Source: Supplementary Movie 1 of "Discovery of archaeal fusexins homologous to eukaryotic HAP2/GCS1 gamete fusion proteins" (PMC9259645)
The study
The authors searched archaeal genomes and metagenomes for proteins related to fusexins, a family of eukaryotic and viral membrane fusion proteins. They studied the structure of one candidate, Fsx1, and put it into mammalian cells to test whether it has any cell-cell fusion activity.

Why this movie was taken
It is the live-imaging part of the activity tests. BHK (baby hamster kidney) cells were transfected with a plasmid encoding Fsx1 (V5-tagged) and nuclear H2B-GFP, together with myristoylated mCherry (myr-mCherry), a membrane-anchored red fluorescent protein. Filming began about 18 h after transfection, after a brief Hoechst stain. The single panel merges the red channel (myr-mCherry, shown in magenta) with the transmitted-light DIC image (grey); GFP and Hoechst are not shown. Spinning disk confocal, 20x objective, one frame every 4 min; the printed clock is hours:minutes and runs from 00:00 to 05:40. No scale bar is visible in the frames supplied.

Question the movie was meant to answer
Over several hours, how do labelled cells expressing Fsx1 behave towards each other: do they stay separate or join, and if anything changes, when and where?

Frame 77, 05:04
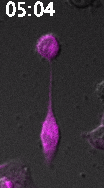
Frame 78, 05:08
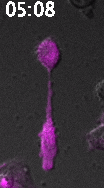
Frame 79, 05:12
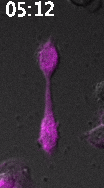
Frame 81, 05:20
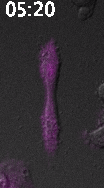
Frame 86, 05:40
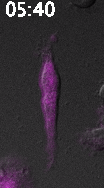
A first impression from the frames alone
Two separate myr-mCherry-labelled cells become one continuous body within about 36 minutes of a stout contact. Frames: the two bodies are separate until 05:04. A continuous mCherry-lined bridge then becomes a smooth taper (05:12), a broad waist (05:20), a short neck (05:28) and one spindle (05:40), with no visible membrane boundary across it. Established: fibroblasts such as BHK cells rarely fuse without a fusogen, and fusexins merge membranes from the outer face. Inference: this is real cell-cell fusion with Fsx1 as the plausible cause, which would mean an archaeal protein can fuse mammalian cells. It is one pair, both cells were labelled beforehand, and there is no Fsx1-free control here, so mixing is inferred from shape rather than marker transfer.

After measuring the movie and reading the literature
Two Fsx1 cells merge: already the paper's claim
Two hamster cells given an archaeal fusion protein touch through a thin thread and become one spindle with two nuclei within about 36 minutes, which is exactly what the paper shows this movie for.

The observation is real, it is one event in one pair, and the authors published the movie to show it. First, what the movie cannot test: exchange of a soluble marker, the Fsx1 level of each cell, or behaviour without Fsx1. A membrane-dye transfer test was run and is inconclusive.

Two strongly labelled BHK cells stay apart, with an unlabelled stretch of at least 25 rows between them in frames 1-74. At 04:44 the lower cell sends out a thread. The gap falls from 80 px at 04:40 to 12 at 05:00 and 1 at 05:04. First contact is thus a thin thread; the bridge becomes stout only 8-12 minutes later. The neck then widens from below 1 px to 18 px, leaving one spindle at 05:40.

A membrane wall should appear as a bright mCherry band, as at the lower cell's early contact with an unlabelled neighbour (residual 0.44-1.07). At the merged neck it is 0.12-0.18, near noise. The endpoint z-stack shows two main Hoechst nuclei in one envelope and no fixed septal plane.

Against this: a partial DIC crease at 05:32-05:36; a rise in the upper half's dye share (0.34 to 0.54) that is confounded by a moving dividing line and a brightness drop shared with a neighbour; and the lower cell's two other contacts, with an unlabelled and a weakly labelled cell, which did not merge. The score is 1 merger in 3 contacts. That fits a need for Fsx1 in both partners, but their Fsx1 status is unknown.

Cause is therefore inferred from the paper's population assays: about five-fold more content mixing than vector, multinucleation without mixing with Fsx1-negative cells, and loss of activity in the fusion-loop mutant. Background fusion is low but not zero.

The source reports everything in this finding: the text says live imaging 'observed bilateral cell-cell fusion', Fig. 4g prints this pair and Fig. 4h its two nuclei. Live fusion of BHK cells with HAP2, EFF-1 and IZUMO1 is also published.

Left unremarked is the approach: a first extension that came within 29 px and retracted, then a second that made contact. The upper cell elongated within a frame of contact, but it had also elongated without contact at 03:48. With one pair and no control this is an anecdote.

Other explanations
1. Tight adhesion or overlap without an open pore (about 8%). For: DIC crease, 20x resolution, movie ends at once. Against: no mCherry band (0.12-0.18 against 0.44-1.07 at a true contact), no fixed plane in z, neck reaching 18 px.
2. Stable hemifusion (about 2%). A neck this wide is unlikely; dye transfer, which would help, is not shown.
3. Real fusion, spontaneous (about 8%). For: background is not zero, about 2-3% mixing in vector controls (Figs. 4c, 5b) and 0.6 +/- 0.5% fusion with RFP alone in another BHK study. Against: several-fold enrichment with Fsx1. One event cannot separate the two.
4. Reversed cytokinesis of sisters (<2%). An unlabelled stretch of at least 25 rows separates them in frames 1-74 and no division is seen. Division before filming cannot be excluded; if so, this is still fusion.
5. Splice, drift or saturation artefact (<1%): continuous frames, negligible saturation. The frame 80-81 brightness step does not create the merger, which is already a single mask at frame 80.

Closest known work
Nearest: PMC9259645 (source, opened): same pair, same event, same interpretation. Nothing in the first reader's finding is left as new.
PMC9187738 (opened): live imaging of BHK cells with AtGCS1/HAP2; 2.2 +/- 0.4% fusion against 0.6 +/- 0.5% for RFP alone and 1.2 +/- 0.2% for a loop deletion. Same cells and approach; differs in fusogen, cytoplasmic marker and live control.
PMC9671554 (opened): live imaging of BHK cells with EFF-1 or IZUMO1, fusion typically between sister cells hours after division. Here the pair is far apart and meets through a thread.
PMC4256407 (abstract only): filopodia in Drosophila myoblast fusion.
PMC8784728 (abstract only): fusexin review.

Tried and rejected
Dye redistribution as proof of lipid mixing: share 0.34 to 0.54, confounded by the moving split row and the brightness step at frame 81. Endpoint share in z runs 0.36-0.62 with the chosen split, uninformative. Septum search in 2D and z: weak, non-persistent fluctuations only. Splice and saturation: negative. Third weak Hoechst peak (77,58; 29.9) not counted as a nucleus. 'Contact wakes the upper cell': weakened, since it elongated at frame 58 without contact. Withdrawn from my first version: a separation of '250 rows', which was wrong (the frame is 188 rows high), replaced by a check.

